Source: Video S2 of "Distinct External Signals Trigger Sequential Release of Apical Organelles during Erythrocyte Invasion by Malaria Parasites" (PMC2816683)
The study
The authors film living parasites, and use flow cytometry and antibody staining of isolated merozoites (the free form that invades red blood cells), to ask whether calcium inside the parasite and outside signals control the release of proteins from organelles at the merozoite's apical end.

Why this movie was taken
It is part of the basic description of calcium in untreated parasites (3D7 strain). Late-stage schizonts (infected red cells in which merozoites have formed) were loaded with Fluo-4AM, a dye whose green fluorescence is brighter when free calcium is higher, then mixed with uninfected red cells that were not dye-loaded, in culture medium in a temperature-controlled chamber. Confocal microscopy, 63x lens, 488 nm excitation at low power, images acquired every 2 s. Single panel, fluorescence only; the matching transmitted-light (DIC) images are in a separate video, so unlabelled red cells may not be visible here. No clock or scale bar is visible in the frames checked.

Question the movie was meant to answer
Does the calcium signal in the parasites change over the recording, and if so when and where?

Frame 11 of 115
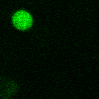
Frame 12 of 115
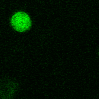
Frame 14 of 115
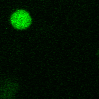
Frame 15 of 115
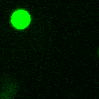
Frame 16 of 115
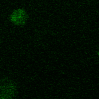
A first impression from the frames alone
Cell-wide Fluo-4 flash in a single image, rising from baseline to saturation just before egress. The intact schizont goes from resting flicker to edge-to-edge saturation in one interval (frame 14 to 15) and is far below rest in frame 16. No ramp, wave or local start is resolved. The filling reaches the smooth outer edge of the cell, so calcium may have flooded the host cytosol through an already permeable red cell membrane, rather than being released only inside merozoites. Saturation hides the true peak and the compartment. Loss of haemoglobin that absorbs the excitation or emission light is a less likely contributor. The flash could be a trigger for egress or an early sign of membrane failure, and this movie cannot separate the two.

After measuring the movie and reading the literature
Calcium flash as host cell becomes leaky
In the one cell filmed, a malaria-infected red cell lit up with a calcium dye for a single image and went dim two seconds later, just before the parasites burst out; this fits calcium entering through a leaky red cell membrane, an event already described in 2013.

The cause of the flash cannot be tested in these files: there is no calcium-free control, no calcium-insensitive dye and no second event. What follows rests on one schizont and on published work.

The flash itself is real. One schizont holds a steady signal for 14 images, rises at least 1.47 fold in image 15 (23 standard deviations), and falls by at least 88% in image 16. The unclipped rim suggests a true rise of 1.6-1.9 fold. No ramp precedes it. The neighbouring schizont and far corner do not jump, and other cells stay in focus. The mid-field background does rise by about one grey level, and a faint glow surrounds the cell; these could be scattered light or leaked dye, and my comparison of red cells with medium could not tell which.

The transmitted-light channel adds the sequence. The outline is intact in image 15. In image 16 the host cytoplasm has cleared and merozoites stand out inside a faint ghost. They disperse from images 18-19, 6-8 s after the flash. Merozoite pixels then hold only 28-37 grey levels, against 181 for the resting cell. This suggests that much of the dye lay outside the merozoites and escaped, although a calcium fall within them is not excluded. The sequence fits calcium entering through fresh membrane pores, followed by dye loss. Haemoglobin loss fits less well, because clearing is visible with the dimming and not with the flash. The first reader's argument from rim filling fails, since the resting signal fills the cell too. A merozoite contribution remains possible: this paper shows isolated merozoites raising calcium after a change of ions.

The source paper prints the moment, at 28 s in Figure 1, without measuring it. The passages read concern free and attaching merozoites. The other two videos are the same recording, so repeats are not testable.

The nearest published result is Glushakova 2013 (PMC3564835). With the same dye, 10 of 14 recordings showed a cell-wide transient 1-11 s before egress, with a fractional rise of 0.22-1.84; 4 of 14 did not. It was absent in 3 of 3 recordings in calcium-free medium and was attributed to entry through pores. The event here falls within those ranges. The same study found that buffering external calcium does not prevent egress, so this influx is unlikely to be a required trigger. Later work describes the poration by other means.

I conclude that the observation is confirmed and the influx explanation likely, at about 85%, mainly on published evidence, and already known. Staged pore opening, ions before dye, is only a possibility that this single clipped recording cannot test.

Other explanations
(1) Rise inside merozoites, either as an egress trigger or as a response to ion changes, about 8%. For: this paper shows isolated merozoites raise calcium on transfer to extracellular or low-potassium buffer (Figure 4A), and saturation hides any such part. Against: the published spike needs external calcium (0 of 3 without it), while egress itself is not prevented by buffering external calcium. (2) Haemoglobin loss or swelling, about 4%. For: clearing occurs. Against: it is visible in frame 16, when signal falls; frame 15 looks intact. A partial contribution is possible. (3) Dye unquenching or redistribution on vacuole rupture, about 2%; untested here. (4) Display, gain or focus jump, about 1%: neighbour, far corner and DIC sharpness argue against.

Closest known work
Nearest: PMC3564835 (Glushakova 2013, Malar J), opened in passages. Same: P. falciparum, Fluo-4 AM, LSM510, cell-wide transient just before egress in 10 of 14 recordings, dF/F 0.22-1.84, 0.98-10.63 s before egress, 0 of 3 in calcium-free medium, attributed to pores in the red cell membrane. Differs: this movie is earlier (2010), single and clipped. PMC5612957 (2017), opened in passages: perforation before egress lets in heparin and phalloidin; no calcium imaging in passages read. PMC5500368 (2017), opened in passages: poration seconds before rupture, with leakage and entry of molecules; cites Garg 2013, not opened. PMC3942320, opened in passages: PKG-dependent Fluo-4 rise in schizont populations, a different signal. PMC13183284, opened in passages: vacuole then red cell rupture; no matching flash in passages read. PMC4804237, not opened. Left as new: nothing established.

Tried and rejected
Halo as proof of leaked dye: rejected, equal over red cells and medium at 18-27 px. Halo scan-order test: weaker above (1.3) than beside or below (3.0, 2.6), inconclusive. Pigment shadow to locate dye: too weak. Ramp before frame 15: none, z 0.9 for summed signal and 1.5 for core. Focus loss as cause of dimming: neighbouring cells stay sharp. Gain jump and duplicated frames: rejected. Mid-field background does rise slightly in frames 15 and 16, unexplained: scatter, out-of-focus light or leaked dye.

